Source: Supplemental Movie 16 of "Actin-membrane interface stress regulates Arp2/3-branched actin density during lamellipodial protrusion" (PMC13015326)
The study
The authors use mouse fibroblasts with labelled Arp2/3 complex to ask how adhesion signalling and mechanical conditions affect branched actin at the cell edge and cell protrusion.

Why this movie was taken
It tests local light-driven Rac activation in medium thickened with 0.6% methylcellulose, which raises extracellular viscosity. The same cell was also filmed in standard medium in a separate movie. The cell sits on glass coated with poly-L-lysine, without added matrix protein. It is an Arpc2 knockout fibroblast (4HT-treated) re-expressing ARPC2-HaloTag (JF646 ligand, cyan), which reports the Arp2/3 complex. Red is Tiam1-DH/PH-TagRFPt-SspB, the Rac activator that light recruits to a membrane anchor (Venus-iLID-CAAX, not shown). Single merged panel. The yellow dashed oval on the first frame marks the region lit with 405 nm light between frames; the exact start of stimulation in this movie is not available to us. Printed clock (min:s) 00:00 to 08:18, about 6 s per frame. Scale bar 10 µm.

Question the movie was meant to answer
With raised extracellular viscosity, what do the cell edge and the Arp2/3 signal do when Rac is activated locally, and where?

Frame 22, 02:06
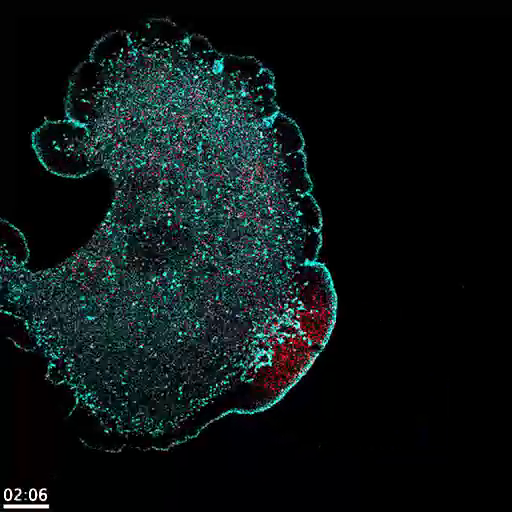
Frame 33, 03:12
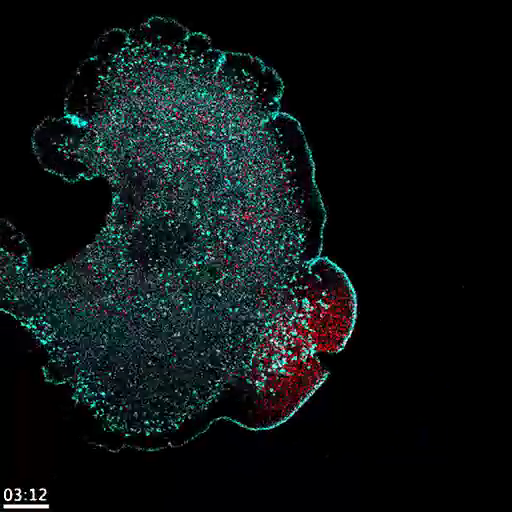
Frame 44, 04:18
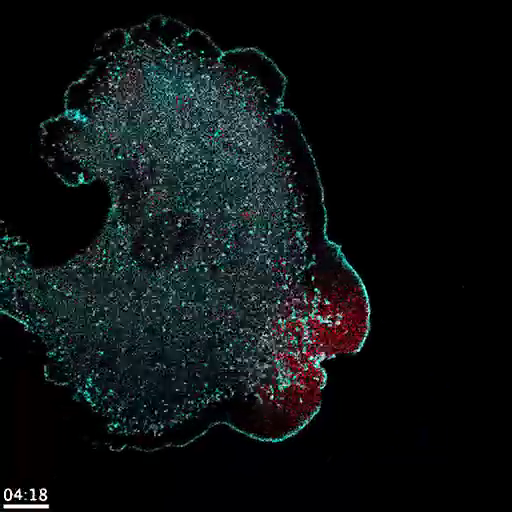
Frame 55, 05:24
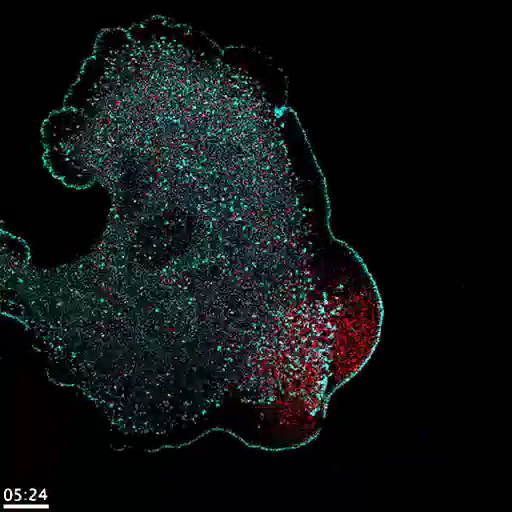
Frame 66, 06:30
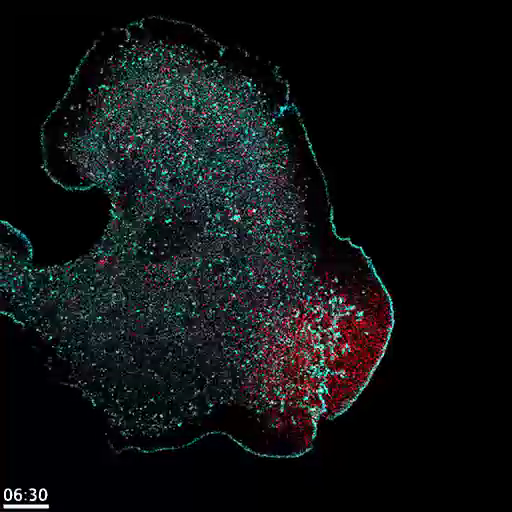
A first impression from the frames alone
Strong Rac-activator recruitment leaves a broad membrane zone almost free of Arp2/3. Seen: from 02:06 Tiam1 fills the protrusion, but ARPC2 is concentrated in a thin edge rim and in clusters several micrometres behind it. The strip between stays ARPC2-poor while it moves outward for 6 minutes. Known: recruited Tiam1 should activate Rac and engage WAVE. Inference: Rac activator at the membrane seems insufficient by itself. A second condition such as WAVE clustering at a curved edge, membrane curvature, or contact with the substrate may decide where branches form. Alternatively, the strip is lifted out of focus or its actin is rapidly debranched.

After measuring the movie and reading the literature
Rac activator fills protrusion; Arp2/3 stays at rim
In one cell in thickened medium, a light-recruited Rac-switching protein spreads over a whole new protrusion while the branched-actin machinery stays mostly in a thin rim and in spots further back, but an unlit side of the same cell has an even emptier gap, so the gap is not caused by the Rac activator.

In the one lit protrusion of this one cell, the observation holds. From about frame 20 ARPC2 forms a rim, then a strip several micrometres wide that is low in ARPC2, then clusters, while Tiam1 is even across all three. The strip holds 0.21-0.36 of the rim value in 12 of 12 time bins. It opens as the edge outruns the clusters and then travels outward. 'Almost free' is too strong: simulated video leakage is about 4 units or less, and the strip reads 19-32.

Cause and mechanism are untested. No Rac sensor, WAVE, F-actin or z-stack exists for this cell, and none of those tests can be run here.

The evidence does not support Tiam1 as the cause of the gap. The unlit right flank, nearly without Tiam1, has an emptier gap (ARPC2 4-8), and blebs in the lit area had dark interiors before recruitment. Movie 14, methylcellulose without Rac activation, changes from a broad band to a thin rim, as Fig. 5D-F quantifies. I read the strip as the zone behind a narrow lamellipodium, overlaid by Tiam1 (about 65%).

Several measurements go against a simple version. A clear gap appears in 1 of 3 unlit sectors, a partial one at the top and none at the bottom. The lit strip has more ARPC2 than unlit strips in 11 of 12 sector-frames, so Tiam1 may add a little branching. A bleb-like sheet with its lower surface out of focus remains possible.

Outside methylcellulose, 0 of 3 Tiam1 movies show the strip. In the same cell in standard medium, Tiam1 and ARPC2 overlap, and lit-edge ARPC2 rises to about twice that of an unlit edge, even in low-red pixels (1.6-2.35), although the text reports little to no enrichment. On poly-lysine in movie 5, ARPC2 fell instead. So the reader's inference that recruitment alone is not enough fits the data but is not shown.

The source displays the strip in Fig. 8A and 8B without comment, and already argues that Rac needs mechanical input and cites WAVE's saddle-curvature preference. Restricted WAVE within a broad Rac zone is published (PMC8185649), as is extended active Rac1 (PMC6240110). What remains is a single-cell display of the mismatch in viscous medium: a new case of a known kind.

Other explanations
1) The ventral cortex of the strip is lifted out of focus, or the strip is a bleb-like sheet poor in cortex (about 20%). For: the protrusion starts from blebs with dark interiors; no z-stack. Against: Tiam1 is as bright there as over the clusters, so some membrane is in the plane, and the rim is in focus; but dorsal membrane alone could give this.
2) Tiam1 present but Rac not active in the strip, for example through a local GAP (about 8%). Untested; β2-chimaerin, a Rac1 GAP sharply localised at the cell tip, is published (PMC6240110). The protrusion follows the lit zone, so Rac is presumably active somewhere.
3) Fast debranching behind the rim: compatible with the best reading, and not separable from tip-only nucleation without F-actin or bleaching data.
4) Display or leakage artefact (<5%). Contrast processing may deepen the gap, but leakage is small and the pattern is in the published kymograph.
Remainder: causes not considered.

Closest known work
Nearest: PMC13015326 (source, opened): Fig. 8 shows the pattern in this cell; Fig. 5 quantifies the narrow methylcellulose rim; the text says Rac is insufficient. Left over: the unremarked Tiam1-rich, ARPC2-poor zone and its comparison with unlit edges.
PMC8185649 (opened, keyword passages): WAVE rings depend on Rac and sit at saddle curvature; the active-Rac marker overlaps a broader, possibly permissive zone. Same idea of a second condition; differs in cells, no Tiam1 recruitment, no viscosity.
PMC6240110 (opened, keyword passages): light-recruited TIAM1 DHPH; active Rac1 extended, peaking a few microns from the edge. The passages read do not compare it with Arp2/3.
PMC8042924 (search abstract only): light-activated Rac1 makes untemplated ruffles away from a template.

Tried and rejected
Gap caused by Tiam1: rejected, because the unlit right flank and pre-recruitment blebs have it. Gap at every unlit edge: not supported, clear in 1 of 3 sectors. Gap as pure colour leakage: rejected. Lit strip's higher ARPC2 as proof of weak Rac-driven branching: not accepted, since blue rises with red in the strip and sheet thickness is unknown. Tiam1-ARPC2 anticorrelation in methylcellulose: not found; correlation stays positive. Lit trough before frame 14 was not measurable with the fixed sector. Movie 5: ARPC2 in the lit region fell with time (122 to 73 at 20-25 px), against a general Tiam1-driven rise. A check crashed and a check failed for the fibronectin profile; both were rerun.

